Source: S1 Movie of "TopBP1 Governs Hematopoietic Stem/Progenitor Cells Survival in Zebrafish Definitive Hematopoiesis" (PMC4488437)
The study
The authors screened ENU-mutagenised zebrafish families for genes acting in definitive hematopoiesis, the wave of blood formation that produces hematopoietic stem/progenitor cells. They picked a recessive mutant line, cas003, and compared homozygous mutants with their siblings.

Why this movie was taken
Blood vessels and blood flow are known to matter for blood stem cells, so the authors checked the circulatory system in live animals. This movie is the control: a wild-type sibling at 5 days post fertilization (dpf). A companion movie shows a cas003 mutant of the same age. It is a single bright-field panel of one whole larva, seen from the side with the head at left. There is no fluorescent marker or colour code. According to the methods, larvae for bright-field imaging were anaesthetised with tricaine and mounted in methylcellulose. The frames carry no clock or scale bar; the frame interval and the scale are not stated.

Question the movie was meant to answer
What do the heartbeat and blood circulation look like in a wild-type sibling at 5 dpf, as a reference for the mutant?

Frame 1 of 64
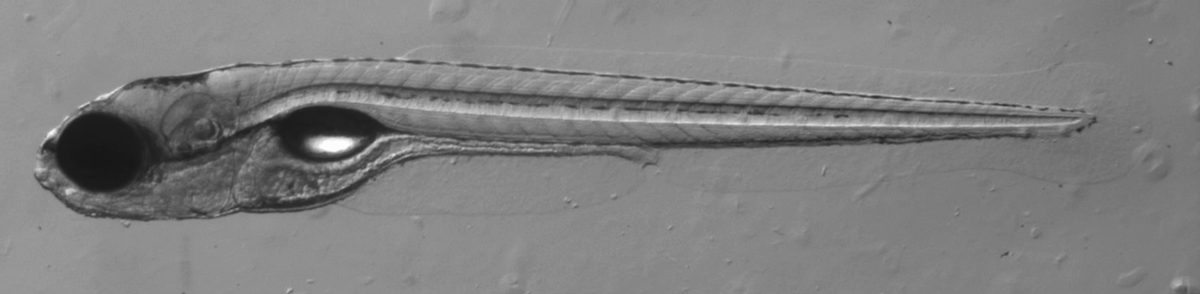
This larva runs a closed, single-loop circulation. The two-chambered heart, tucked ventrally between the jaw and the liver and gut, fills its atrium from the great veins and ejects from its ventricle through the gill arches. Blood then runs along the dorsal aorta beneath the notochord, turns in the tail and returns through the caudal and cardinal veins. Other zebrafish work shows that flow helps stem cells emerge from the aortic floor at about 1–2 dpf; they then lodge in the caudal hematopoietic tissue, between the tail artery and vein, and seed thymus and kidney. At 5 dpf most circulating red cells are still expected to be primitive, so brisk flow would not by itself prove definitive hematopoiesis. The movie instead sets the wild-type standard for pumping and flow, against which a vascular cause of the cas003 defect can be judged.

The sibling looks healthy: its trunk is straight with regular chevron somites, the swim bladder is gas-filled (dark because gas refracts light away), and little yolk remains above the slim belly. No swelling distends the heart region, which argues against the pericardial edema typical of heart failure. One still cannot show beating or flow; later frames must, bearing in mind that tricaine can slow the heart.

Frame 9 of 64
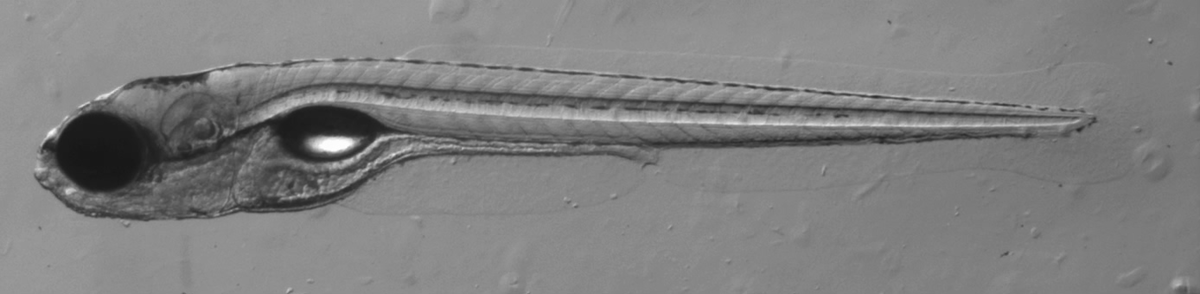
The wild-type heart beats steadily through this interval while the skeletal muscle stays silent. The ventral tissue just in front of the liver switches between two configurations on successive frames and returns to nearly the same one on every second frame, whereas the ear, gills, liver and trunk show no such alternation. About one beat therefore fits into two frames, if no whole beats pass unseen between them. The individual chambers are hard to outline in this side view, but the back-and-forth cycle itself is plain.

The trunk, tail, eye and jaw hold still, probably because tricaine blocks the sodium channels that nerve and skeletal muscle need to fire. The heart has its own pacemaker, and in zebrafish embryos low to moderate tricaine leaves its rate nearly unchanged but lowers the volume of each stroke (PMC1955438). Blood is also moving: the tail vein flickers well above the surrounding muscle, as passing red cells would make it do.

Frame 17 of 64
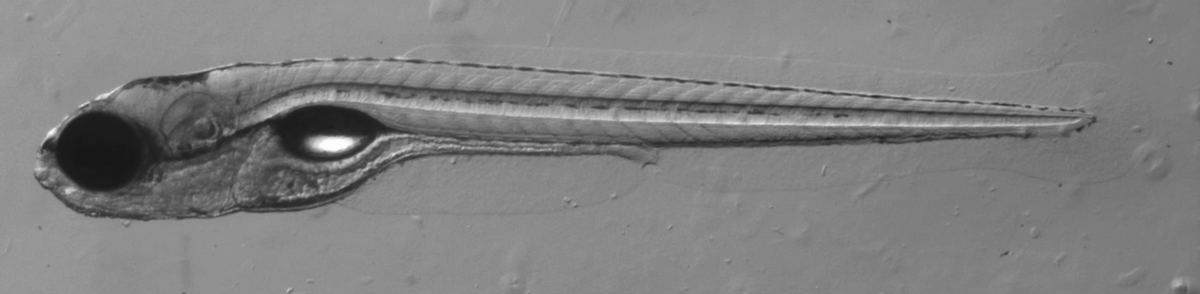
The heart keeps its regular beat, and its contractions now account for the small shifts where the heart region meets the liver. The strongest movement lies within the heart itself, low in the chest, and again reverses on every frame. The thin border behind it moves weakly in the same back-and-forth way, while the liver, ear and notochord do not. The pericardial cavity lies against that border, so the beating heart probably tugs on it with each stroke.

Red cells are being driven around the tail circuit. Dark patches move tailward along the dorsal aorta beneath the notochord, and the pattern in the tail vein moves headward, both by roughly one-fortieth of the larva's length per frame. Near the end of the interval an especially dark patch, probably a cluster of red cells, sets off down the aorta. Opposite flow in artery and vein is what a complete circuit should show. The heart region remains free of edema.

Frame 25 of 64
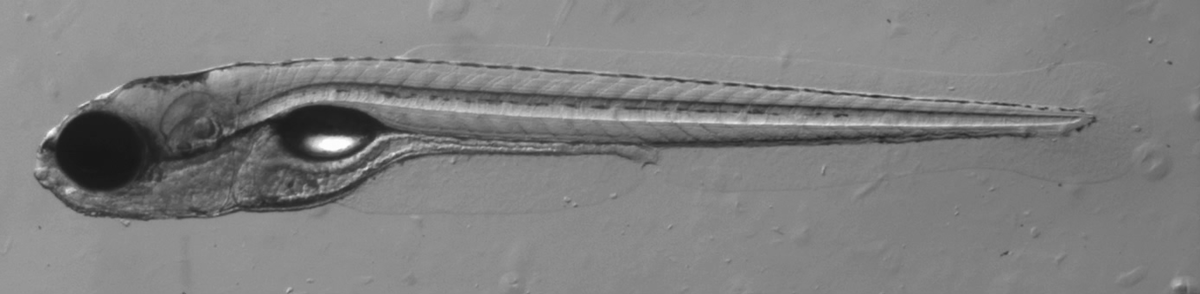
The heart goes on pumping without a visible pause, and blood keeps running tailward in the aorta. The dark cluster of probable red cells that entered the tail aorta travels on toward the tail tip at about the same pace, roughly one-fortieth of the body length per frame. The ventral heart still alternates between two shapes from frame to frame; the pair of shapes is changing slowly, as expected if the beat is not exactly locked to the camera.

Near the end of the interval the hindgut starts to contract: its lower wall just in front of the anus begins to draw up. Larval zebrafish show rectal contractions from about 4 dpf in other work (PMC7859111), so smooth muscle is evidently still active here although the jaw makes no breathing strokes and the trunk is still. A jaw quieted by tricaine need not starve the tissues, since larvae of this age probably still take up much of their oxygen through the skin.

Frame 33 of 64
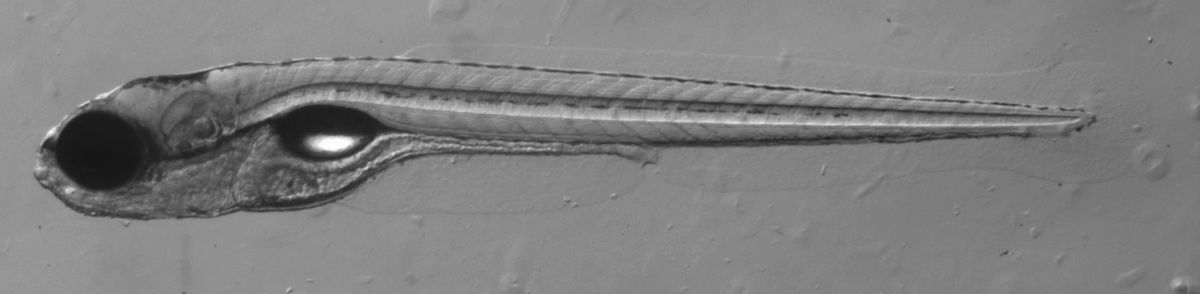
The hindgut completes its squeeze in this interval: the lower wall just in front of the anus draws up most near frame 30, then begins to relax. Farther forward, the folded lining of the mid-intestine starts to change shape too, so the gut is mechanically active along part of its length. Smooth muscle probably drives both, since the trunk muscle beside it does not move. This motion lies well behind the liver and is much slower than the heart's, so it cannot be the source of the rapid movement in the chest.

The heart meanwhile reverses on every frame as before. Its two sampled shapes drift further from those seen at the start, so the camera is now catching slightly different phases of the beat. Red cells keep returning headward in the tail vein, about one-fortieth of the body length per frame. If the larva is about 4 mm long, that is near 0.1 mm per frame. Without a known frame interval, neither figure becomes a rate in seconds.

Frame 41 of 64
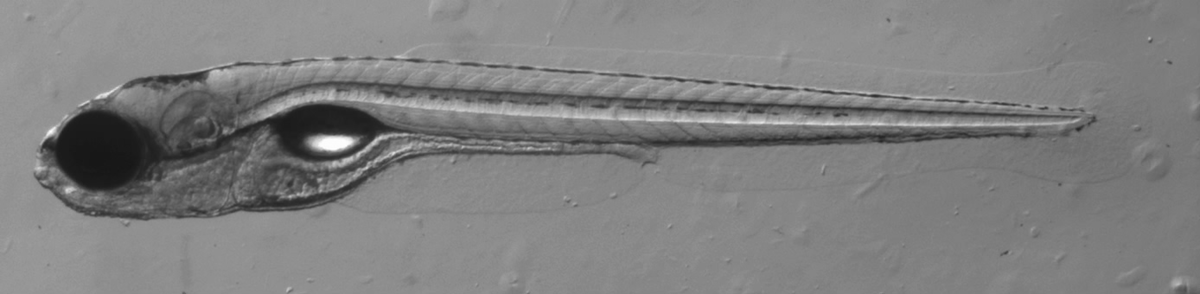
The circuit runs in both directions at once in this interval: probable red cells move tailward in the dorsal aorta and headward in the tail vein, each by roughly one-fortieth of the body length per frame. Similar pace in artery and vein fits blood being carried through the tail rather than sloshing back and forth. The heart still alternates on every frame, and no pause appears. The hindgut relaxes, its lower wall settling back by about frame 40.

The tail stretch now showing flow matters for blood formation. In other zebrafish work, the caudal hematopoietic tissue lies between these two vessels, and by 5 dpf stem/progenitor cells or their descendants have also seeded the thymus, near the ear and gill arches, and the kidney, near the swim bladder. Flow can deliver cells to these sites, but bright-field contrast does not tell progenitors from other blood cells. Normal flow therefore does not show how well progenitors have expanded.

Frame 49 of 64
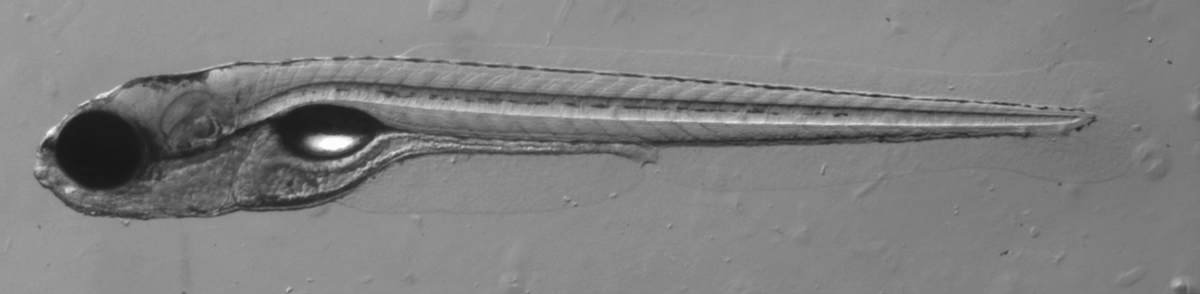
The heart keeps a steady rhythm, and the two shapes it alternates between now change less from beat to beat than they did in the middle of the movie. They differ clearly from the opening pair: the camera is probably catching the heart about a quarter of a cycle away from the phases it first sampled. Such slow slippage means that the beat and the frame rate nearly match, and the change need not reflect any change in pumping strength.

Blood continues headward in the tail vein at the earlier pace. No dense patch gathers near the heart's inflow or along the tail, and the brain stays translucent. When zebrafish circulation fails or vessels leak, red cells often pool or bleed into such places, so their absence agrees with the flow seen directly. Toward the end of the interval the hindgut begins another squeeze in front of the anus.

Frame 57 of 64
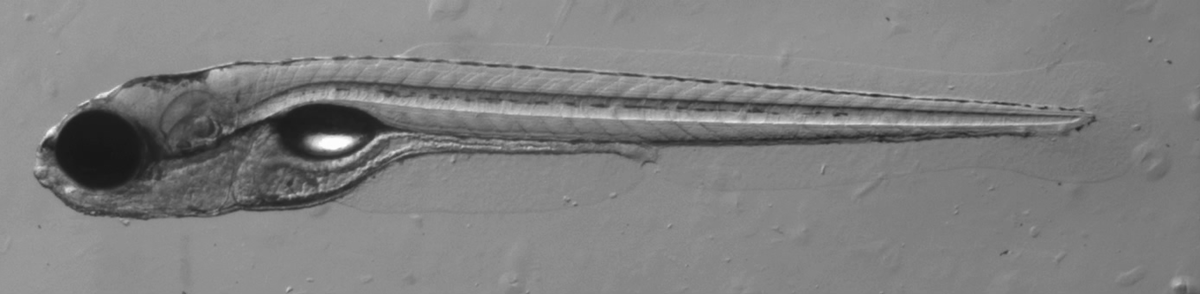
The wild-type heart continues to beat, with its movement centred in the low chest just in front of the liver and reversing on every frame. The border with the liver only follows along weakly, so it is a neighbour being tugged rather than the source. The ear, notochord and liver interior show no alternating motion beside it.

The hindgut draws up its lower wall again and holds the tightest shape toward the end of the interval, about 27 frames after the previous peak. This recurrence suggests a slow rhythm of rectal contraction, though two full squeezes are too few to fix a period. Tricaine does not preclude this, because gut calcium waves have been imaged in tricaine-treated larvae (PMC8821699). The tail vein still flickers above the surrounding muscle, which fits red cells passing, but this short interval alone gives no clear reading of their direction.

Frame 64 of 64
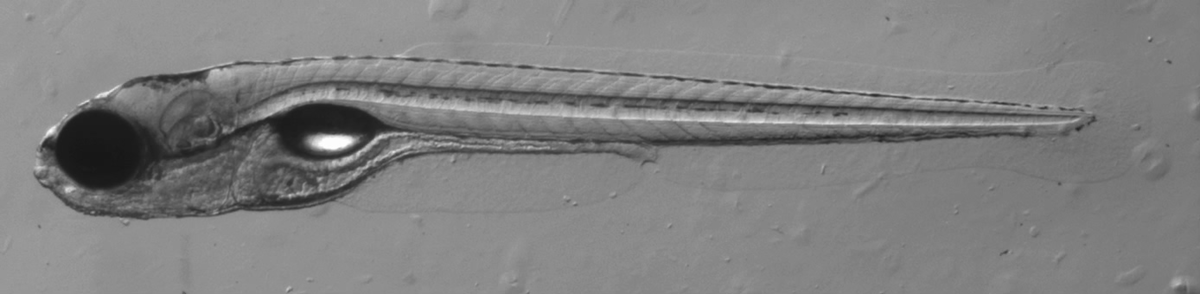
The larva ends the movie with its heart beating as regularly as at the start and blood still moving tailward in the aorta. The ventral heart alternates strongly from frame to frame, with an inner chamber edge coming and going on alternate frames, and no pause or skipped stroke stands out. The hindgut begins to relax from its second squeeze. Skeletal muscle remains silent throughout.

The gas-filled swim bladder gives one further clue to health: in other work, larvae fill it by swimming up and gulping air, so this sibling's muscles and nerves probably worked before it was anaesthetised.

The wild-type reference is therefore functional as well as anatomical: a regular heartbeat, tailward flow in the aorta, headward return in the tail vein, and no edema or pooled blood. A mutant that matched these features would be unlikely to owe its blood defect to a stopped heart or blocked circuit at 5 dpf. That would not exclude a flow defect at 1–2 dpf, when stem cells emerge from the aorta.

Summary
A 5 dpf zebrafish runs a single-loop circulation: the two-chambered heart pumps blood through the gill arches into the dorsal aorta, and the caudal and cardinal veins return it. Other work links flow to stem cell emergence from the aorta at about 1–2 dpf, before seeding of the caudal hematopoietic tissue, thymus and kidney.

From frame 1 to 64 (real time unknown), this wild-type sibling's heart beats without a visible pause. The low chest in front of the liver alternates between two shapes on successive frames, so about one beat fits into two frames if no whole beats are missed. Probable red cells move tailward in the dorsal aorta and headward in the tail vein, each by about one-fortieth of the body length per frame. Trunk, eye and jaw stay still, probably because tricaine silences skeletal muscle. The hindgut, in contrast, squeezes twice in front of the anus, tightest near frames 30 and 57. The trunk is straight, the swim bladder inflated and the heart region free of swelling.

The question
The movie answers the question: in the wild-type sibling the heart beats regularly and blood circulates through the tail. The beat is visible in every interval. Flow direction is clear over the whole movie, and cell patterns move about twice as far over two frames as over one, although single short intervals do not always resolve it. Blood also runs down from the back in a tail intersegmental vessel and in a vessel behind the ear, probably both veins. No blood pools and no edema forms.

Heart rate in beats per minute and flow speed in millimetres per second remain unknown, because the frame interval and scale are not stated. If the larva is about 4 mm long and its heart beats two to three times per second, with one beat per two frames, the flow would be roughly 0.4–0.6 mm per second. That is the same order as the peak aortic speed of about 0.8 mm per second reported in control embryos (PMC1955438). Normal flow at 5 dpf does not show what flow was like when stem cells emerged.

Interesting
1. The shapes sampled from the heart change slowly between about frames 17 and 45, then change less. The beat probably slips by about a quarter of a cycle against the camera, which implies a very steady rhythm. Confidence is moderate, since a small change in heart position could contribute. Faster imaging with a myocardial reporter would give the true rate and each chamber's filling and emptying.

2. The hindgut contracts twice, about 27 frames apart, while skeletal muscle is silent. Rectal contractions are known from 4–7 dpf (PMC7859111), so smooth muscle is the likely driver. The motion is clear; its rhythm is uncertain from two squeezes. Longer timed recordings in siblings and mutants would show whether gut motility is also affected.

3. In the companion mutant movie the heart also beats, and blood runs tailward in the aorta and headward in the tail vein, but aortic cells advance only about a quarter as far per frame. Its swim bladder is also less inflated. Both directions of flow are clear; slower flow is uncertain, because the two frame intervals may differ and only one larva of each genotype is shown. Timed velocity measurements in several larvae of both genotypes, at 1–2 and 5 dpf, would test this.

